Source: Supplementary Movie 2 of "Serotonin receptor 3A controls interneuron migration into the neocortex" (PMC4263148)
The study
The authors ask whether the serotonin receptor 5-HT3A, an ion channel, plays a part in the migration of mouse cortical interneurons that come from the caudal ganglionic eminence (CGE).

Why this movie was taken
It belongs to a drug test on dissociated cells at two embryonic ages; this is the E14.5 set. Tissue containing the migratory stream was dissected from GAD65-GFP embryos and the cells were plated in serotonin-free medium and filmed after one day in vitro. Green is GFP, which preferentially labels CGE-derived interneurons; it marks cells, not activity. One panel: a control period of 360 min, then 360 min with the 5-HT3A agonist SR57227 (100 nM), labelled "Control" and "Agonist". Numbers 1-3 and arrowheads mark example cells. The caption mentions an end image with example tracks (control white, agonist red). Printed clock 0 h to 12 h 10 min. Scale bar 10 µm.

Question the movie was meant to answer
How do these interneurons move before and during agonist exposure, and is there any difference between the two periods?

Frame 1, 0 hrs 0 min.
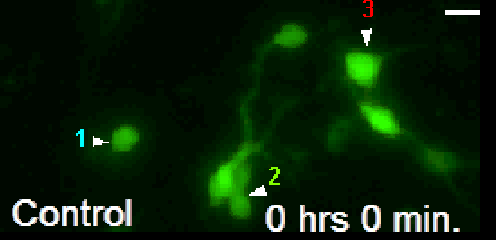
These GFP-labelled cells are young inhibitory interneurons, mostly CGE-derived, taken from their migratory stream and plated for a day. In tissue, such cells extend a leading process that samples guidance cues and adheres ahead of the soma; microtubules and actomyosin then move the nucleus forward in steps, so the cell body alternates between pauses and jumps. Calcium entry and membrane depolarisation can tune this cycle. 5-HT3A is a serotonin-gated cation channel that could supply both, and in serotonin-free medium it should be largely unstimulated. The control period therefore gives each cell's own baseline before SR57227 opens the channel.

At the start, the cells are in mixed states. Cell 1 is isolated and rounded with no process bright enough to see, so it may be unpolarised or resting. Cell 2 sits in a tight cluster, from which a process runs roughly 30 µm to an oval soma; which cell owns it is unclear. Cell 3 has a compact, angular soma beside a spindle-shaped neighbour, whose tapered ends suggest a polarised, migratory form. These contacts matter, because neighbours can serve as substrate or hold a cell in place. Shape shows only readiness to move; speed and direction need later frames.

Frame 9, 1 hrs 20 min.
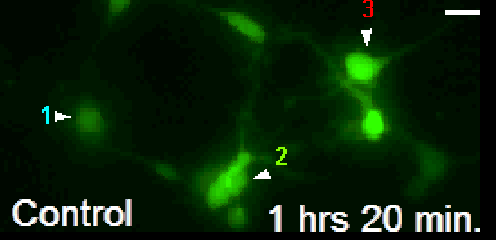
Without any agonist, these interneurons already move by the extend-then-jump cycle. Cell 1 barely shifts for 40 min, but by 30 min a faint process roughly 20 µm long reaches out ahead of it. Its soma first stretches to the base of that process and jumps about 8 µm between 40 and 50 min, then turns and travels about 9 µm further along it by 1 h 10. So it was pausing rather than immotile, and its process set the new direction before the nucleus moved. Its dimming is probably loss of focus.

The oval cell above the cluster steers by branching: a new branch appears near its soma by 30 min, and the soma elongates and travels into it, about 14 µm overall, rather than following the strand toward the cluster. Cell 2's soma stretches and slides up against its cluster neighbour, probably using it as substrate.

Cell 3 stays put while its process lengthens, so extension alone does not move a nucleus. Its neighbour's process on the far side fades, and a thick one now runs past cell 3, suggesting repolarisation, though overlapping cells could mimic this.

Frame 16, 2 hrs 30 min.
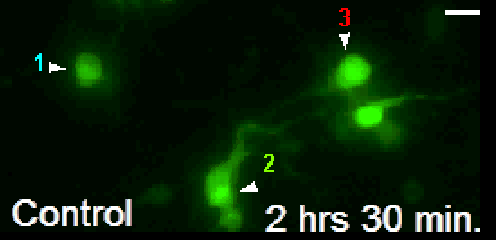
The cells keep migrating at baseline, and this interval shows how readily they change polarity. Cell 1 advances about 14 µm in two main jumps, roughly 8 µm between 1 h 30 and 1 h 40 and 5 µm between 2 h 00 and 2 h 10. A faint extension precedes each, as if the nucleus is being drawn into it, probably by actomyosin contraction and microtubule pulling. By 2 h 30 cell 1 has rounded up and slipped back slightly. Its brightness recovers, supporting focus as the cause of its earlier dimming.

The oval cell migrates out of view, while a dim cell travels about 15 µm to cell 3's neighbour. That neighbour gives up its process toward cell 3; a new one appears about 90° away by 2 h 10, its base thickens, and the soma realigns, so the cell has chosen a new front.

Cell 3 withdraws one process, favours the opposite one, and shifts only about 3 µm. The process from cell 2's cluster now bends toward cell 3, but cell 2's soma does not follow; overlapping its neighbour, it appears to slip about 3 µm back the other way. Either extension and nuclear movement remain uncoupled, or that process is the neighbour's.

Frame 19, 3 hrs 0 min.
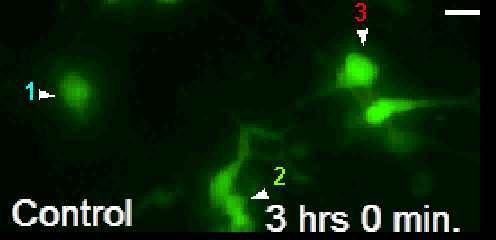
Still without agonist, the cells are at different phases of the same migration cycle. Cell 1 runs a clear step-pause-step: its soma moves about 4 µm by 2 h 40, stays almost still until 2 h 50 while it bulges on the side it will travel toward, then moves about 4 µm that way by 3 h. That fits forward swelling before nuclear translocation. A short new stub on another side suggests its front is still unsettled.

Cell 3's neighbour now commits to the front it chose earlier: its soma changes from round to a wedge tapering into a thicker process. Its centre advances only 2-3 µm, so the nucleus is probably just starting to enter.

Cell 2's soma stretches and bends about 3-4 µm toward the small cell below, away from the long process, although their overlap hides the boundary. That makes it less likely that this process is cell 2's leading process. Cell 3 becomes more angular but shifts no more than its surroundings, so it is still pausing.

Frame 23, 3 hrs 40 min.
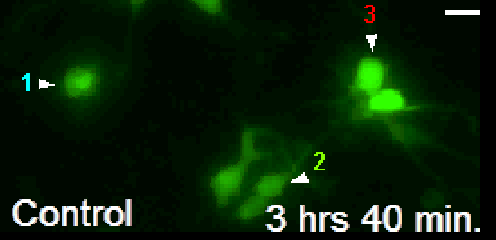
Cell 2 breaks from its cluster and migrates, still without agonist. Its soma travels about 10 µm toward cell 3 at a fairly steady 2-3 µm per 10 min, so baseline movement can be gliding as well as jumping. It rounds up as it separates, which probably requires releasing neighbour adhesions, then stretches along its path by 3 h 40, with a faint process ahead. A smaller cell lines up behind it, perhaps following it as substrate. The long branched process stays with the neighbour left behind, so it belongs to that cell; its side branch toward cell 3 fades.

Cell 3's neighbour stretches into its leading process by 3 h 10, but then shortens against cell 3 while the process thins. Its earlier commitment therefore yields only about 4 µm of advance. Cell 3 loses its angular corner and shifts about 3 µm into contact with it; adhesion may be holding both.

Cell 1 withdraws its stub, drifts slightly, then steps back about 3-4 µm in the last 10 min, so its polarity remains unstable.

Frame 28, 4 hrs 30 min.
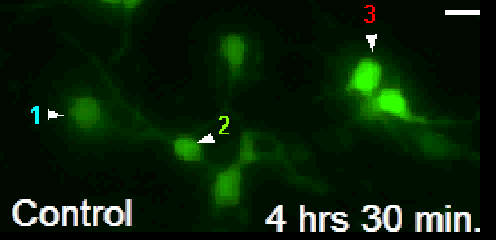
Cell 2 reverses its polarity and makes the fastest run so far, still without agonist. Its soma turns back toward the neighbour it had just left, overlaps it completely by 4 h (hence the brief brightening), and emerges on the far side, covering roughly 25 µm by 4 h 20 before it pauses. A thin process already points that way at 4 h, before the soma emerges, and it remains long during the pause, so the front probably stays anchored while the nucleus rests. The neighbour keeps its branched process, which supports the identity of the emerging cell. The small companion leaves in another direction, so the idea that it was following cell 2 was wrong.

Cell 1 creeps until 4 h 20, then jumps about 9 µm. Another interneuron enters and glides 3-4 µm per 10 min, slowing by 4 h 30.

Cell 3 stays in place, while its neighbour narrows along its leading process and advances only 2-3 µm. Baseline speed and direction therefore vary widely, which any agonist comparison must exceed.

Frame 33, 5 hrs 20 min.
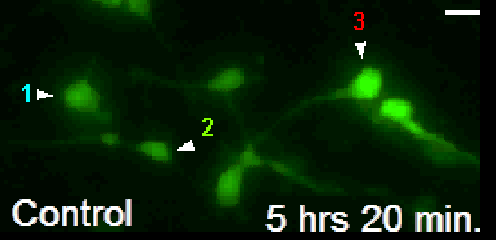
Cell 2 now shows that a nearly resting soma can have a very active leading process. Still without agonist, its process swings to a new direction and by 4 h 50 runs about 40 µm ahead to a bead-like tip, probably a growth cone, which advances 8-9 µm by 5 h; over those 20 min the soma only creeps about 4 µm. Meanwhile the process base swells, and the swelling separates from the soma by 5 h and sits about 12 µm ahead. The soma then stays almost still until 5 h 10 and jumps about 4 µm toward it. In migrating interneurons such swellings receive the centrosome and Golgi before nuclear movement (PMC4396449), probably true here, although by 5 h 20 a short extension from cell 1 also reaches toward this swelling.

The interneuron that entered earlier steers by branching: a faint side branch forms from 5 h, and the soma swings into it with a 6 µm jump by 5 h 20 while its old process thins.

Cell 1 jumps 4-5 µm by 5 h, then pauses. Cell 3 parts slightly from its neighbour and probably extends the new process reaching the branched cell, though its soma shifts only about 2 µm.

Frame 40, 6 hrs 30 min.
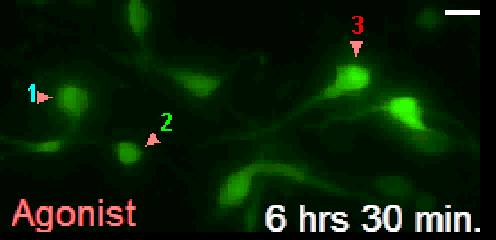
The agonist is now present (labelled from 6 h 10), so SR57227 should open 5-HT3A channels where cells express them and let in depolarising cations. GFP cannot report that. Cell 2 jumps about 6 µm by 5 h 30, pauses through the end of control, then moves about 5 µm from 6 h 10 and rounds up. The other migrating interneuron stretches into its process and advances about 5 µm over the same 20 min. Cell 3 moves about 3 µm, but its process base had already thickened during control, so this step was prepared before the drug. Cell 1 makes its only large steps of this interval while still in control, about 5 µm out by 5 h 40 and back by 5 h 50, and is nearly still in the first 20 min of agonist. These speeds all fall within baseline, and it is too early to credit the agonist.

Cell 3's long process slips off the branched cell, whose fork smooths into one curved process. Its neighbour pulls soma into a thick process while extending a thin one opposite.

The swelling assigned to cell 2 leaps about 12 µm ahead by 6 h 30, with a faint process from cell 1 nearby, so its ownership is now doubtful.

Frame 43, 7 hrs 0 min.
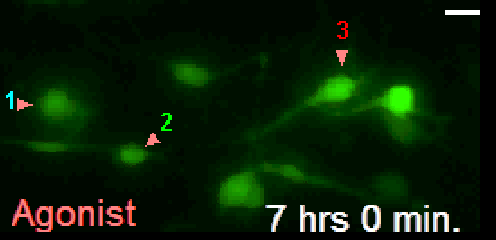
Fifty minutes into the agonist period, these interneurons still run their usual cycle out of step with one another. Cell 3 gives the clearest example: its soma first broadens into the process base by 6 h 40, then follows about 3 µm by 6 h 50 and slightly less by 7 h, becoming a streamlined oval. That order fits nuclear translocation into a prepared front. Its neighbour instead withdraws the thick process it was entering, rounds up over a dimmer cell, and keeps the opposite process, so its front has switched again.

Cell 1 hesitates, then jumps about 6 µm after 6 h 50. A curved process now links it to the swelling once assigned to cell 2, so cell 1 is the likelier owner, although a strand also runs toward cell 2, which nearly pauses.

A second soma, its process visible beforehand, slides against the cell with the curved process, where a swelling now sits about 15 µm ahead. The agonist could favour such steps by depolarisation and calcium entry, but these speeds and reversals remain within baseline.

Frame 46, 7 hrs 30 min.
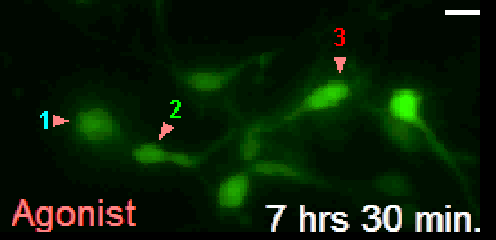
Several interneurons now establish or strengthen a leading front, 80 minutes into the agonist period. Cell 2 reverses polarity: the process and swelling on its far side shorten by about 8 µm and disappear, while a thin process appears opposite by 7 h 20. By 7 h 30 this carries a swelling about 9 µm ahead, and the soma stretches and moves about 3 µm toward it. That exchange of fronts makes cell 2 again a plausible owner of the lost swelling, although cell 1 moved in parallel with it.

Cell 1 jumps about 9 µm, pauses, then steps 3 µm toward cell 2. A new process rises from the lower cell toward cell 3's strand, and a swelling on it separates to about 14 µm ahead while the soma lags; the swelling on its older curved process stays where it was. The second soma is no longer distinct, so the new process could be that cell's. Cell 3 creeps 2-3 µm along its process. Its neighbour loses the process toward it and thickens the opposite one, supporting the earlier switch.

SR57227 might promote such commitment through calcium entry, but cell 1's jump only matches its control maximum.

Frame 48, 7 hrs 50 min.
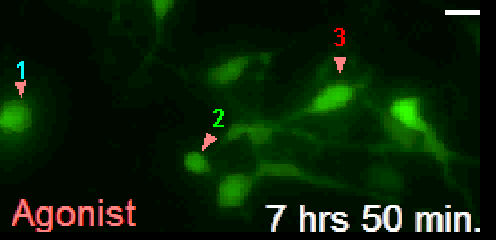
Cell 1 makes its largest step in the movie so far, 1 h 40 into the agonist period. It first moves about 5 µm away from cell 2 by 7 h 40, reversing its last step, then about 19 µm the same way by 7 h 50, roughly twice its largest control jump. Strong pulling by actomyosin, perhaps aided by agonist-driven calcium entry, could explain this. But the soma is round with no visible leading process, so brief loss of adhesion is also possible.

Cell 2 confirms its new front: its soma moves 7-8 µm into the place its swelling had held, rounds up, then moves 6 µm more, bending toward the lower cell. So here the nucleus catches up with its swelling in one step. A two-lobed swelling about 17 µm beyond it is probably a different one, since it spreads from where the lower cell's detached swelling lay.

The upper dim cell speeds up to about 7 µm along its process, and another soma enters behind a process already visible. Cell 3 pauses, while its neighbour thickens its front but advances only 2 µm. The response, if real, is uneven.

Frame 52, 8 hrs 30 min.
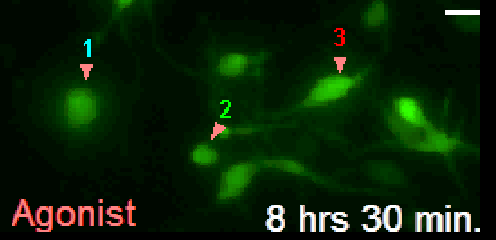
Cell 1 reverses its polarity again, 2 h 20 min into the agonist period. It nearly stalls until 8 h 10, then its soma runs back toward cell 2 by about 9 µm and another 8 µm, recovering most of the ground it gave up in its 19 µm leap. At 8 h 20 a faint swelling lies about 10 µm ahead, and the soma moves toward it by 8 h 30. This looks like active translocation into a front too dim to see well, which makes simple loss of adhesion less likely. Agonist-driven depolarisation could be raising cell 1's speed, but not its persistence.

Most others pause. Cell 2 stays round, shifting 1-3 µm. The two-lobed swelling beyond it resolves into separate beads, the nearer a bead-like tip on a strand from cell 3's side, so it is probably not cell 2's. Cell 3 keeps its spindle shape but now shows a second process at its former rear, and its soma begins to shift that way. The lower cell's soma tapers into its curved process but advances little. Cell 3's neighbour barely moves while the branch point ahead of it swells, though the dim cell beneath may own that swelling.

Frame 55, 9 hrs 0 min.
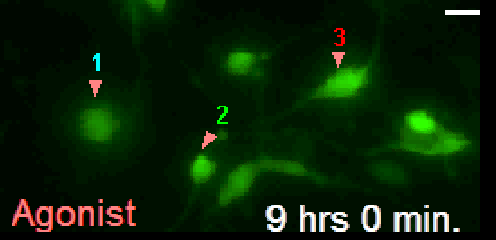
Cell 3's neighbour finally appears to move its nucleus into a front it has been preparing, 2 h 50 min into the agonist period. The upper side branch at the swelling ahead is gone by 8 h 40, and the soma then speeds up toward the swelling, about 5 µm in total. The dim cell beneath still makes the swelling's ownership uncertain.

Cell 1 persists for once: it advances about 6 µm toward cell 2 by 8 h 40 and 2-3 µm more, turns angular, then rounds up and pauses. Cell 3 reverses: its soma slides about 4 µm back toward its former rear, broadening on that side beside the process there, while the old front narrows to a tapered trailing end.

Cell 2 stalls, then creeps 3-4 µm away from the bead-like tip. A short bridge joins the two at 8 h 50 before fading, so I may have dismissed cell 2 as the bead's owner too soon. A faint process now leaves its opposite side, suggesting another reversal. The lower cell barely moves. The agonist may be supporting these steps, but their sizes remain within baseline.

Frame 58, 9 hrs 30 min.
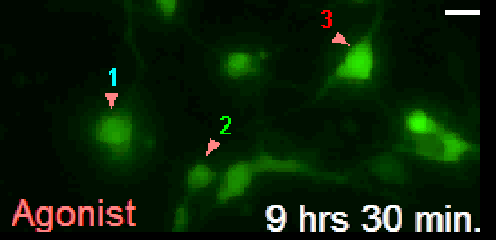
Three hours and 20 minutes into the agonist period, cell 2 appears to build a new front while cell 1 overreaches and retreats. The bead-like tip beside cell 2 is gone by 9 h 10, and the faint process on its opposite side now holds a swelling about 10 µm from the soma, then 13 µm. Cell 2's soma dims but shifts only about 2 µm, so cytoplasm and organelles may be moving ahead of the nucleus. An arriving neighbour could also produce that swelling.

Cell 1 advances about 5 µm twice, stretching toward a faint swelling ahead, then rebounds about 7 µm by 9 h 30, perhaps because its front failed to anchor. Cell 3 glides about 6 µm, and its soma changes from oval to a wedge pointing into the process it is entering.

Cell 3's neighbour stops while the swelling ahead enlarges, so its nuclear advance was brief. Sustained depolarisation by SR57227 might favour movement, but these steps remain within baseline and polarity still reverses.

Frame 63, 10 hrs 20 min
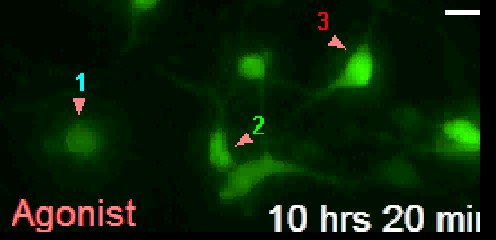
Four hours and 10 minutes into the agonist period, cell 3's neighbour makes its strongest nuclear advance so far. Its soma stretches along its front by 9 h 50 to 10 h, then moves about 11 µm over the next 20 min to the site of the enlarged swelling. That sequence suggests the swelling was its own prepared front, although the dim cell beneath still overlaps it.

Cell 2 abandons the front I thought it was building. Its soma first shifts toward the swelling, with a process joining them at 9 h 50. By 10 h the swelling is gone, leaving a faint strand, and the brighter soma has moved 5 µm the other way. It then stretches into a new, faintly branched process, so its contents may have flowed back during repolarisation.

Cell 1 advances 6-7 µm toward cell 2, then retreats 4 µm and a further 12 µm, dimming, perhaps from focus. The last step somewhat exceeds its control maximum of about 9-10 µm, but reversal cancels its progress. Cell 3 pauses with its process intact. SR57227 could be enlarging some steps without stabilising direction.

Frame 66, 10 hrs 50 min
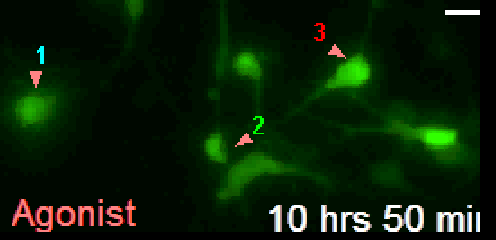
Four hours and 40 minutes into the agonist period, cell 3's neighbour throws away the advance it has just made. Its soma reaches the swelling's site at 10 h 20, but a thin process appears at its rear by 10 h 30 and grows to roughly 30 µm, and the bright soma elongates and glides about 8 µm back behind it, over the dim cell. The old front, which the nucleus had already entered, therefore did not hold the cell's polarity.

Cell 1 turns its retreat from cell 2 into a sustained run. A faint lobe on its outer side at 10 h 20 precedes an 11 µm jump toward that side. The soma then moves about 3 µm further and turns to advance 6 µm, so its retreat was not just a rebound, as I implied. The lobe favours active translocation, but with no clear process, weak adhesion or drift remains possible.

Cell 2 stretches into its branched process by 10 h 30, then rounds up with little net advance. One branch fades while the other aligns with a long strand carrying a bead about 15 µm ahead; an incoming cell could own both. Cell 3's soma leans into its process but shifts only 2 µm.

SR57227 may be enlarging cell 1's steps through calcium entry, but uneven responses and no parallel untreated culture leave this open.

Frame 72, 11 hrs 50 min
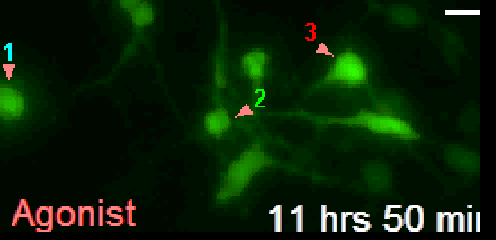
Cell 3's neighbour, now migrating back past cell 3, gives the clearest nuclear translocation of this stretch, 5 h 40 min into the agonist period, and its first attempt fails. Its soma stretches into the process base by 11 h 20, then gathers back at the rear by 11 h 40 as the base thins. Between 11 h 40 and 11 h 50 it jumps about 9 µm forward, leaving a tapered trailing end, probably because rear contraction finally overcame adhesion; in other interneurons myosin II gathers behind the nucleus at this step (PMC4396449). The leading process stays extended toward cell 2 throughout, so the front held while the nucleus slipped.

Cell 2 glides about 7 µm along the long strand, becoming a spindle by 11 h 30, then rounding. The bead ahead fades without a soma arriving, weakening my idea of an incoming cell there.

Cell 1 shuffles, then creeps about 6 µm outward, so its fast run has ended. Cell 3 briefly becomes triangular, drawn toward two processes, but stays put.

These steps match control values; SR57227 could contribute, but shows no uniform acceleration here.

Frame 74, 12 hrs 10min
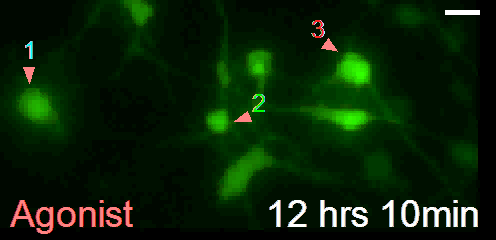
Six hours into the agonist period, cell 3's neighbour completes a sustained run and ends directly below cell 3, well back from the front it abandoned. After its 9 µm jump, the soma moves another 8-9 µm by 12 h and 3 µm by 12 h 10, rounding up before tapering into a thicker process base. The front therefore stays engaged as the nucleus follows, probably through repeated rear contraction. Its roughly 20 µm in 30 min is close to cell 2's fastest control run.

Cell 1 reverses again, moving inward about 2-3 µm, then 5 µm. Its tapered front now points along its path, favouring active migration over drift. Cell 2 barely moves, although a faint process, possibly its own, reaches about 16 µm toward cell 1's side. The bead on its long strand becomes compact again. Cell 3 rounds up and pauses.

Some of cell 1's agonist steps exceeded its control maximum, consistent with 5-HT3A-driven calcium entry, but pauses and reversals persisted. Quantified tracks and a parallel untreated culture are needed to separate drug from time.

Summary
These CGE-enriched interneurons migrate by extending a leading process, swelling at its base, moving the nucleus forward in steps, pausing and often choosing a new front. Actomyosin and microtubules probably drive this, but GFP shows only cell shape and position. During control, cell 1 alternates pauses with jumps of up to about 10 µm. Cell 2 leaves its cluster by 3 h 40, then reverses past its neighbour, covering about 25 µm by 4 h 20. Cell 3 is held near its neighbour, shifting only 3-4 µm by 3 h 40; they begin to part near 5 h 20. With SR57227, labelled from 6 h 10, cell 3 moves about 11 µm into its process by 8 h 10, slides about 12 µm back by 9 h 30, then mostly pauses. Cell 1 leaps 19 µm by 7 h 50, returns, and runs outward after 10 h. Cell 2 repeatedly changes front. Cell 3's neighbour enters its prepared front by 10 h 20, reverses, and travels about 20 µm between 11 h 40 and 12 h 10.

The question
Partly. The cells migrate in both periods by the same stepwise cycle, and no difference is shared by all. Cell 1's path rises from about 18 to 27 µm/h, from 34-38 µm per 2 h in control to 50-56 µm with agonist, and three steps exceed any in control, yet its net displacement does not grow. Cell 2 shows no gain (about 14, then 11 µm/h; its best run is in control). Cell 3 makes longer excursions, but its first was prepared before the drug, and the film's end tracks for it are about equal. In the companion E17.5 film, with the same control-then-agonist order, the three example tracks total roughly 50 µm in control and 340 µm with agonist, so this E14.5 response is weak and mixed by comparison. That fits younger cells having less receptor: Htr3a mRNA rises about fivefold as CGE interneurons invade the cortical plate (PMC5068808). Few, selected cells and no parallel untreated dish or antagonist leave causation open.

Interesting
First, front formation does not guarantee nuclear movement. Cell 2's process reached about 40 µm while its soma crept 4 µm and then paused (4 h 30 to 5 h 10), and cell 3's neighbour stretched, gathered back, then jumped (11 h 20 to 11 h 50). Rear contraction or adhesion may be limiting. I am fairly sure of the uncoupling, not its cause; image centrosome, nucleus and myosin, and inhibit myosin II.

Second, contact may restrain or redirect cells. Cell 3 became mobile after parting from its neighbour, which could explain its change without the drug; cell 2 crossed its neighbour. This is a moderate-to-low confidence idea. Compare sparse and dense cultures, with and without agonist, and block adhesion molecules.

Third, reversal is common even after the nucleus has moved: cell 3, its neighbour and cell 1 all undid agonist-period advances of 10 µm or more. Speed and directional persistence may be controlled separately; loss of N-cadherin makes nuclear movements reverse often in MGE interneurons (PMC4522564), so weak adhesion in dissociated culture is one explanation. My confidence is low. Use membrane labelling, calcium imaging and 5-HT3A-null cells, scoring step size and persistence separately.

